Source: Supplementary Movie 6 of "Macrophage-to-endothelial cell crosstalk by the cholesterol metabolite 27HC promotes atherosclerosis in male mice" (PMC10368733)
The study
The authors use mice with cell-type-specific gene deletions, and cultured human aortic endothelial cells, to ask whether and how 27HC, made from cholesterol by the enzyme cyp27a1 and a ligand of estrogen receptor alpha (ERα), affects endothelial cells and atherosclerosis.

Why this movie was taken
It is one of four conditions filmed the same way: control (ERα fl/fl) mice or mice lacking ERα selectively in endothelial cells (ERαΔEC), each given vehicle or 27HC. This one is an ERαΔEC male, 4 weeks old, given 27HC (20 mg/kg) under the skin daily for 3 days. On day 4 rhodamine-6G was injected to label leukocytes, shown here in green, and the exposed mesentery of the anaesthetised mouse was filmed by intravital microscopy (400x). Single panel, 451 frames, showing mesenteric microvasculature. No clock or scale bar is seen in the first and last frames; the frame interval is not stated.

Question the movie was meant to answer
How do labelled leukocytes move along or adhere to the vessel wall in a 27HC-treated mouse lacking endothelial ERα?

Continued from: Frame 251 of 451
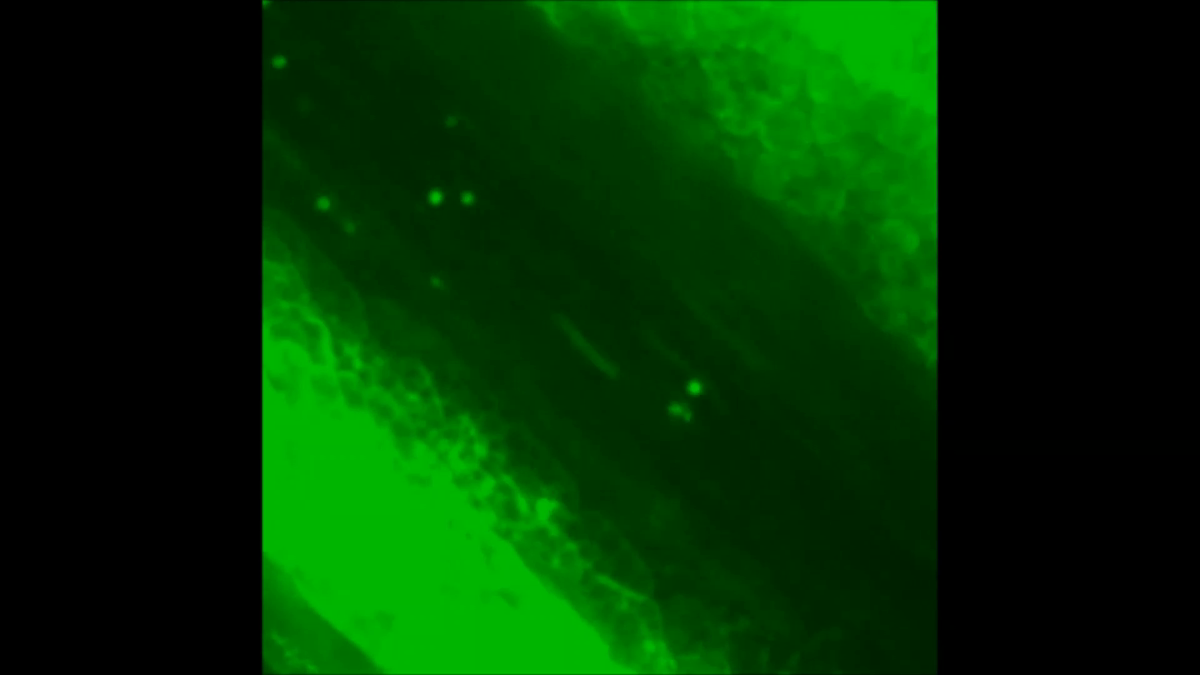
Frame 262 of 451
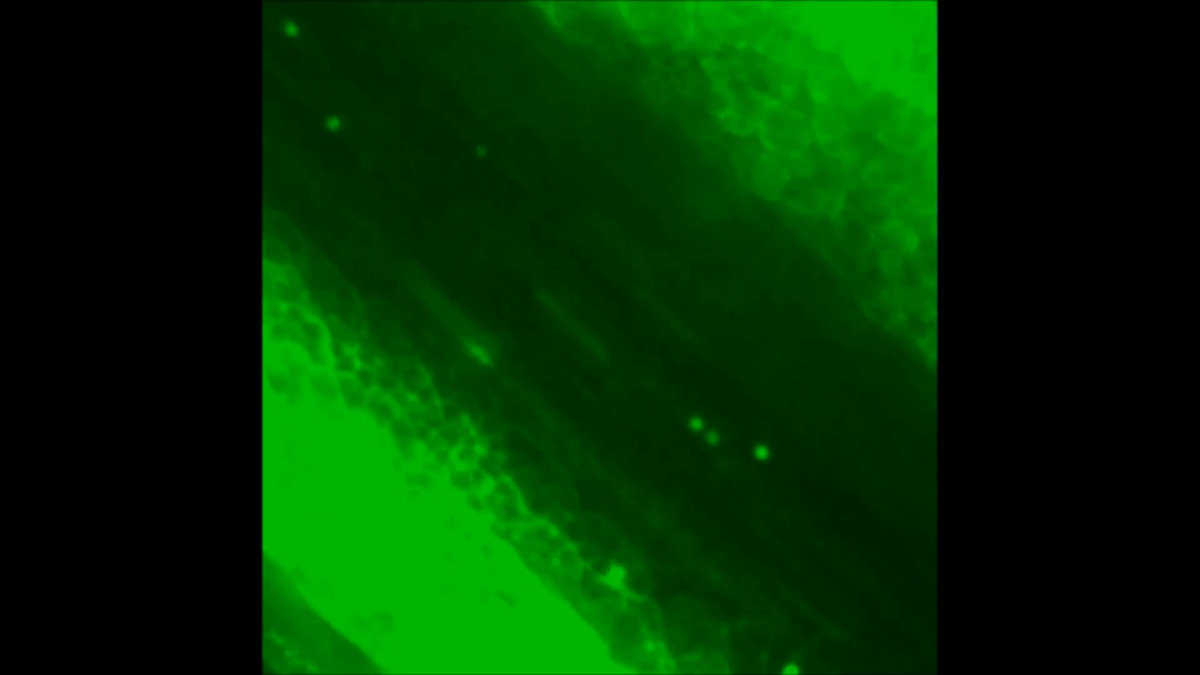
The leukocytes' holds keep failing abruptly after slow creeping, as if only a few selectin bonds carry each cell and the last break hands it to the flow. The brightest cell of the compact group creeps just over one diameter in seven frames, blurs, then slows again about five diameters on, so it was rebound. A newcomer settles in beside the group, perhaps the midstream cell that vanished about eighteen diameters upstream two to four frames before. It rolls closer to the dimmer member until they almost touch, but different speeds would suffice.

Upstream, a midstream cell creeps about two diameters, then is lost by frame 262. Another cell skips about six diameters within two frames and may be the elongated cell now beside the wall margin. The large wall body advances about six diameters, half in one jump, so it too is rolling.

A cell cut by the field's edge near that wall has scarcely moved for about seven frames. It is a candidate for arrest, but that is too brief to call firm adhesion. New arrivals keep the count near nine.

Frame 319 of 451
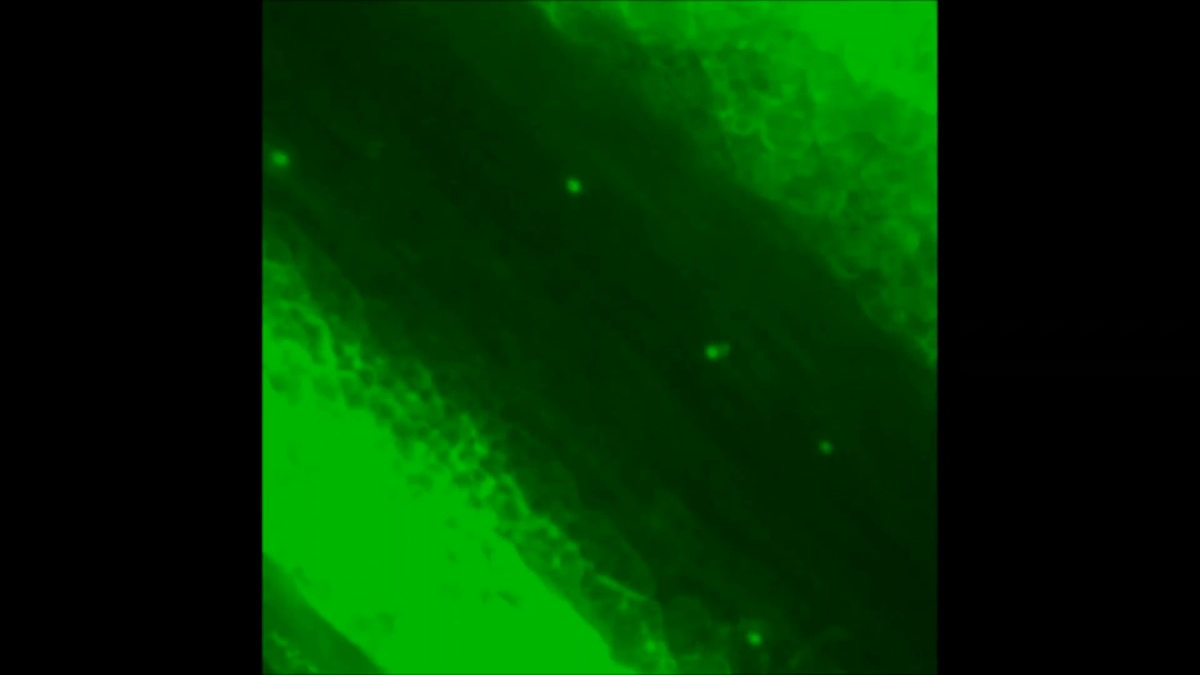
The candidate for arrest fails: the leukocyte cut by the field's edge creeps into view, advancing about one cell diameter by frame 271, then about two per ten frames, and quickens to about four before it rolls out at the edge near frame 305. It is among the slowest rollers, so many selectin bonds or weak integrin engagement could brake it, but it never locks. In cremaster venules, intermediate-affinity β2 integrins support such slow rolling without arrest (PMC8417109). Its path first cuts across the venule's axis, the same curve taken by cells entering near frames 1, 200 and 210, so inflow from a side branch is likely.

Capture and loss continue. The compact group touches at frame 271 and has spread by 281. About nine cells at frame 291 become four at 300, roughly eight at 309 and six now. The large wall body had gone by 271.

One contact looks longer-lived. A dim leukocyte trails a bright one from about frame 290 and touches it from about 300 onward. Rolling about eight diameters per ten frames, they stay in contact while the partner swings from behind to ahead and back to the side. This strengthens the case for occasional leukocyte-to-leukocyte binding, although matched speeds remain possible.

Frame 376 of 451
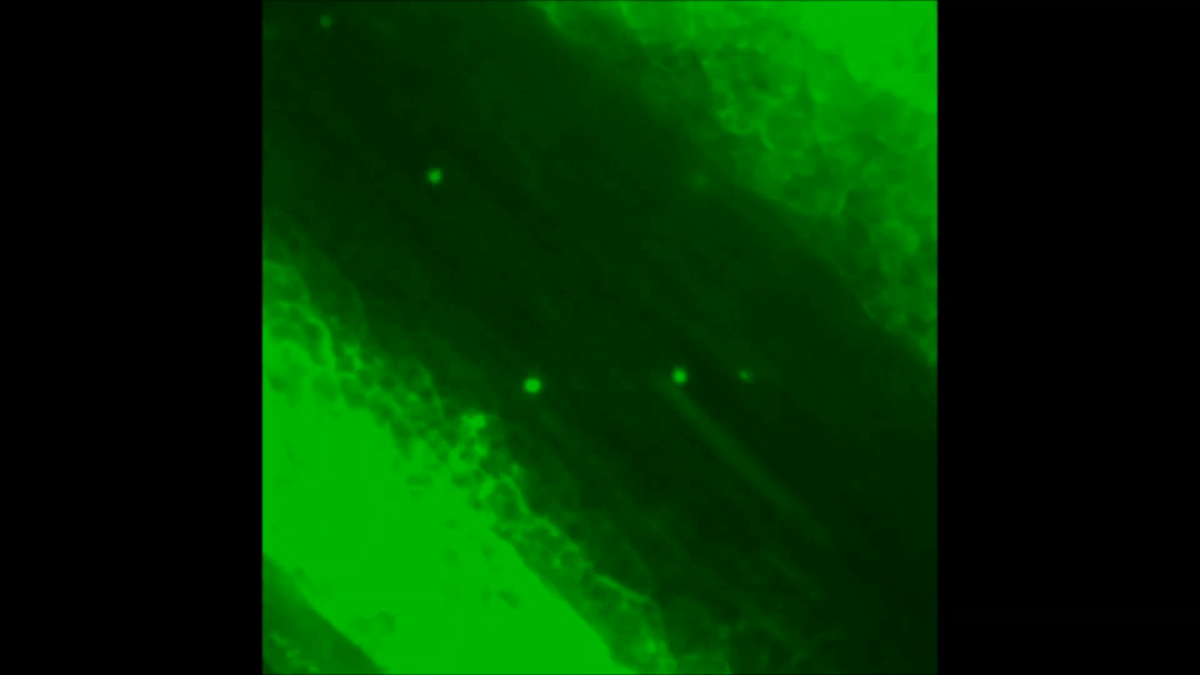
The venule wall nearly clears of rolling leukocytes and then refills: about eight cells at frame 338 fall to one clear midstream roller at 367, then five at 376, so captures still do not accumulate. Meanwhile one fast cell probably draws a streak about fourteen diameters long in a single exposure, showing how strongly the wall slows the rollers.

The bright and dim partners stay in contact until frame 338, about 38 frames and some 30 diameters of uneven rolling. The dim one then drops behind, and the bright one rolls out of the field by 347. Staying together through changes of pace makes leukocyte-to-leukocyte binding the likelier reading, and the parting shows that any such bond is reversible.

The slowest behaviour is at the margins. A bright body, probably a leukocyte, rolls in along one wall by frame 324 and nearly stops, shifting only about half a diameter between frames 332 and 346. It then quickens and leaves the field by about 358: a near-arrest that did not last. At the other margin, a larger body advances about ten diameters in ten frames, brakes to about four in the next ten and to one in the last nine. Dense selectin bonds or partial integrin engagement could brake such cells, but lasting arrest is still not seen.

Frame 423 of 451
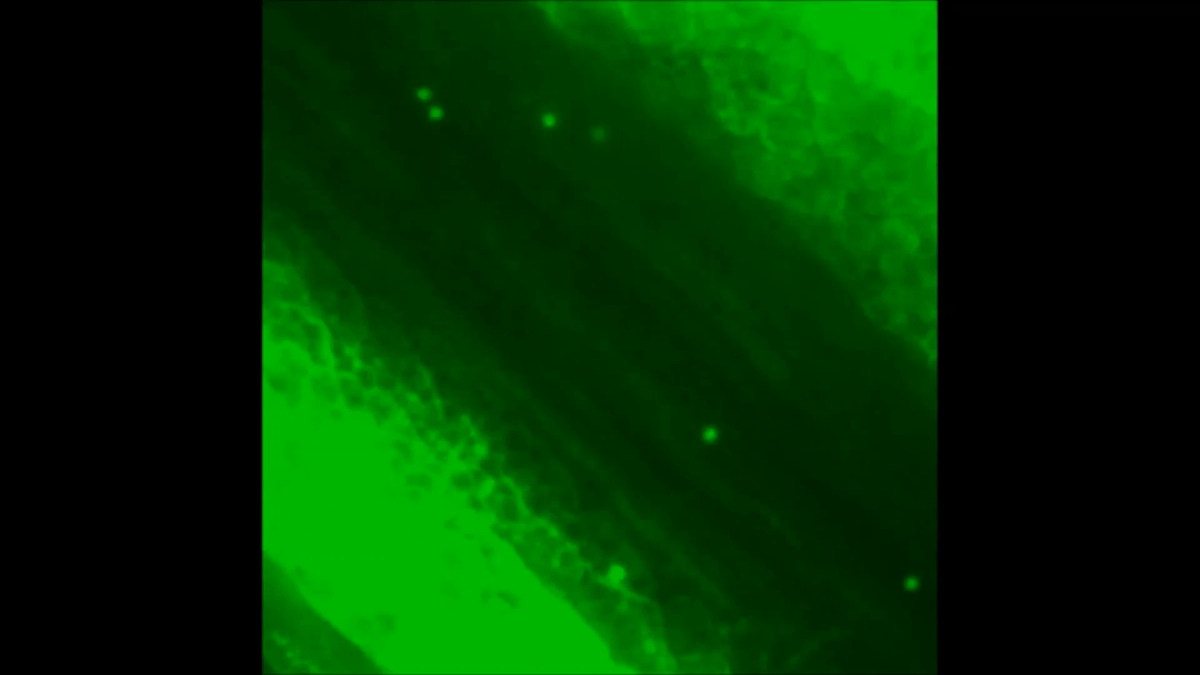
The selectin-type hold can last a long time without ever becoming arrest. Two leukocytes seen at frame 376 can probably be followed for all 47 frames, alternating creep and skips. The leading one creeps about four diameters in nine frames, vanishes, and probably reappears about seven diameters on in the very next frame, which would be near the speed of free flow. It then brakes to about two per ten frames before quickening toward the field's edge. The one behind creeps two to three diameters per eight frames, with a faster stretch of six to seven. Meanwhile the brightest cell nearer the opposite wall is lost within about four frames.

At the opposite wall margin two bodies creep in line. The smaller, ahead, advances about four diameters by frame 393, then skips about six. The larger creeps roughly six diameters in 39 frames, gradually quickens and skips about seven from the same stretch of wall near frame 420. Rollers near frames 65 and 255 also quickened there, so this release may depend on the place, through sparser ligand or stronger shear, as well as on chance bond loss.

Upstream, two leukocytes roll nearly side by side from frame 415, too briefly to infer binding. About seven cells are now visible, a modest refill without firm arrest.

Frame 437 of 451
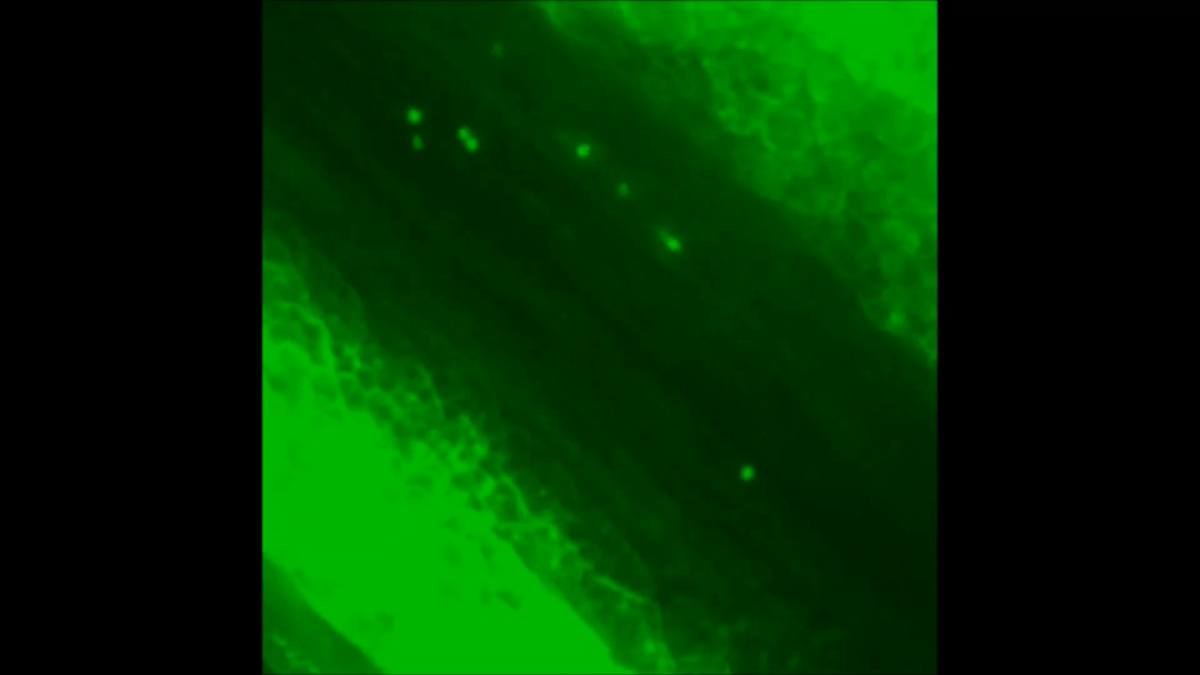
The venule refills from upstream while one slow wall-held body lets go and another seems to stop. The long-held body at the opposite wall margin advances about one diameter in two frames and is gone by frame 428, in line with failing selectin bonds. At the far margin, beside the pair's side of the venule, a faint blurred body, probably a leukocyte, slides along the wall, halts near frame 430, brightens by 433 and does not shift measurably through 437. It lies where another wall body slowed near frame 324. This is a candidate for arrest, but too brief to call firm adhesion. The leader of the two long-tracked leukocytes rolls out of the field. The cell behind it keeps an even pace, nearly four diameters in 14 frames.

The pair too brief to interpret at frame 423 closes to contact by 425 and creeps on, touching, for 12 frames, modestly supporting leukocyte-to-leukocyte binding, though matched rolling remains possible. Two newcomers behind it draw closer.

A dim leukocyte appears just downstream of a bright roller at frame 432, after a haze behind that roller. It could be a secondary capture, but it soon rolls ahead. Another dim cell, moving nearly a diameter per frame, is lost after 432. About nine cells are now rolling, crowded upstream.

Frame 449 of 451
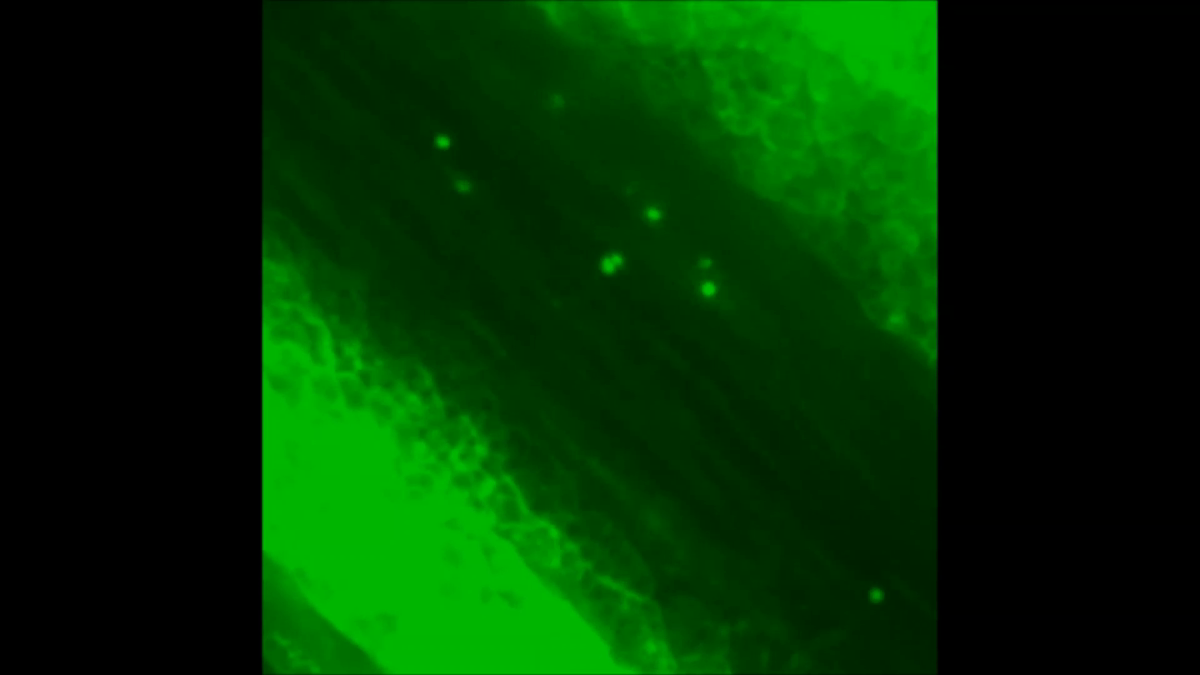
Two leukocytes now probably move as one unit, a second good sign here of leukocyte-to-leukocyte binding after the bright and dim partners of frames 300–338. The touching pair creeps just over one diameter in four frames, then is gone from its place and appears, blurred, about five diameters downstream. It slows over the next six frames, still touching, as its axis swings from along the flow to across it. Shared release, recapture and tumbling fit selectin bonds to the wall failing before the bond between the cells, possibly L-selectin on PSGL-1. Matched rolling is now less likely, though not excluded.

Other contacts are looser. A dim leukocyte slows near the bright roller ahead without lasting contact, and another cell touches an upstream roller for about two frames, then is gone. The two newcomers drift apart.

The long-tracked downstream cell blurs, skips about seven diameters, then slows again, so rebinding keeps working. About ten leukocytes are rolling, but the body at the far wall margin does not join them: it has held its place since about frame 433, shifting far less than a diameter while every roller moved on. Integrin engagement could hold it, but a dense patch of selectin bonds or a sheltered spot would look the same over so short a time.

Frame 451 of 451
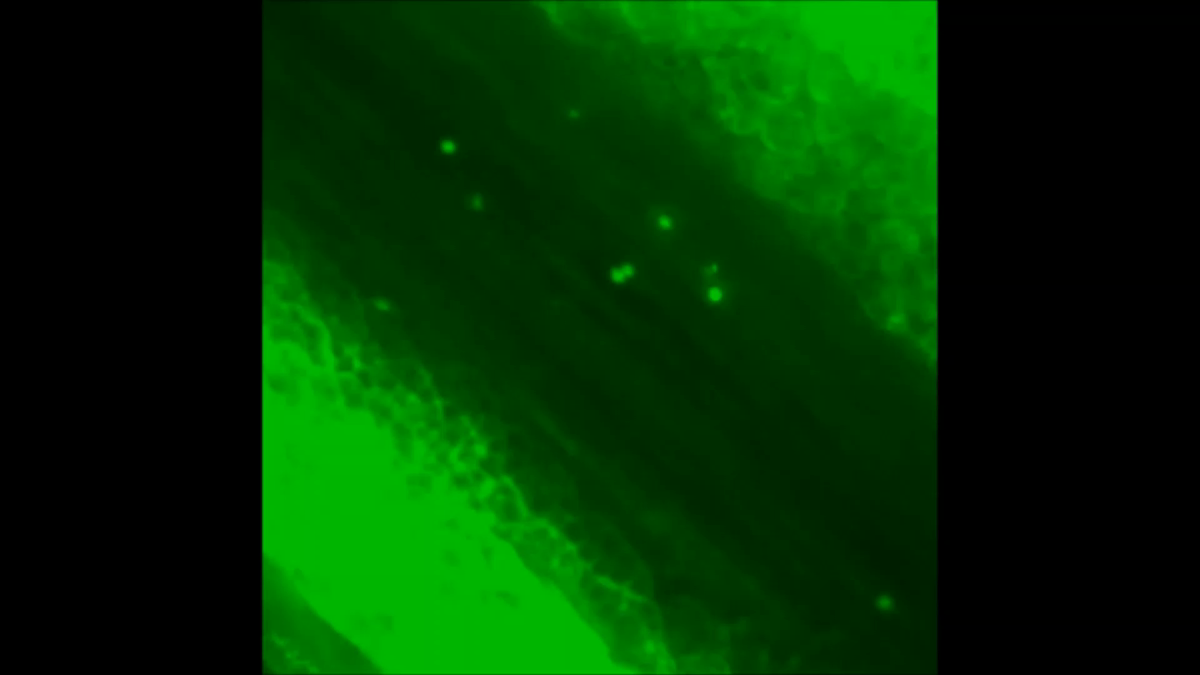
The venule ends with its wall slowing most leukocytes and perhaps holding one. Every roller that can be followed moves downstream over these last two frames, from about half a diameter for the slowest bright cells to well over one for two dim upstream cells. Selectin bonds of differing number or lifetime could explain that spread. All of them step little, then more, together, because the frames are not evenly spaced in time, so that shared lurch is not stop-and-go rolling.

The touching pair advances about one diameter and its axis stays across the flow, so it still probably moves as one unit. The dim and bright leukocytes ahead keep their small gap, which matched rolling alone could explain. Near one wall margin, a leukocyte is faint at frame 450 and clearer at 451, about one diameter on, perhaps a new capture. About ten cells are rolling.

The body at the far wall margin stays put, having shifted only about a quarter of a diameter since frame 433. The movie stops too soon to tell firm adhesion from a long pause. Otherwise capture, rolling and release persist to the end in this 27HC-treated animal without endothelial ERα. That would fit a need for endothelial ERα in 27HC-driven adhesion, but only comparison with the other conditions can test it.

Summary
Flowing blood carries leukocytes past the venule's endothelium, which catches some and slows them, probably through selectin bonds that form at a cell's leading side and break behind it. Rolling normally gives chemokines time to activate integrins, which can then arrest the cell. Here capture, rolling and release recur throughout. All but one of the leukocytes that can be followed move on; a single body at a wall margin holds its place over the last 18 frames or so.

Rolling cells come and go in waves: about five at frame 1, eleven at 119, two clear ones at 171, ten at 228, one clear midstream roller at 367 and about ten at 451. Some enter by a curved path, probably from a side branch. Individual cells creep, skip downstream and slow again, as if bonds fail and re-form. The slowest hug the wall margins, where single bodies can be traced for 65 to 70 frames (about 12–77, 201–267 and 358–428). One there shifts only half a diameter between frames 332 and 346, yet leaves by about 358. Fast streaks show that flow continues.

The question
In this 27HC-treated mouse lacking endothelial ERα, labelled leukocytes roll in stop-and-go fashion and detach or leave the field. Frames 1–58, 119–171, 228–319 and 376–451 show this best. Firm adhesion is only partly settled. The body that stops at about frame 430 and stays to the end may be adherent, but adhesion is usually scored as no movement for 30 seconds (PMC3919751), and the frame interval is unknown. The frames are also unevenly spaced in time, so pauses of one or two frames mean little.

The companion movies suggest what differs. The 27HC-treated mouse with endothelial ERα has about a hundred bright leukocyte-like bodies in its vessel at any time, against about five here, about nine in the vehicle-treated control and usually none in the vehicle-treated mutant. That fits a need for endothelial ERα in the 27HC effect. Most cells in that crowded vessel still creep rather than stay fixed, and speeds cannot be compared because its images are each held for three frames. Each condition is one vessel, and surgical trauma itself mobilises P-selectin (PMC5437312), so more animals are needed.

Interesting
1. Two pairs probably travel as bound units. A bright and a dim leukocyte stay in contact from about frame 300 to 338, over some 30 diameters, before parting; another pair touches from 425, skips downstream together and turns across the flow by 449. L-selectin on PSGL-1 or a platelet bridge could join them; in mice whose L-selectin bonds last longer, rolling clusters are common and blocking L-selectin dissolves them, while normal neutrophils mostly roll singly (PMC5437312). Confidence is moderate. Platelet labelling and L-selectin- or PSGL-1-blocking antibodies would test this.

2. Four bodies creeping along one wall margin skip ahead from the same stretch of wall (near frames 65, 255, 395 and 420). The repeat is fairly certain, its cause unknown: sparser endothelial ligand, stronger local shear or wall shape could explain it. Mapping rolling speed along the wall, with P-selectin staining and flow measurement, would separate these.

3. Crowding rises and falls repeatedly (frames 119–171, 228 and 338–376), and one body halts at about frame 430 near where another slowed at 324. Delivery or upstream capture may fluctuate, and a sticky or sheltered site may favour stopping; both are guesses. Longer, timed recordings with upstream cell counts and integrin blockade would test them.

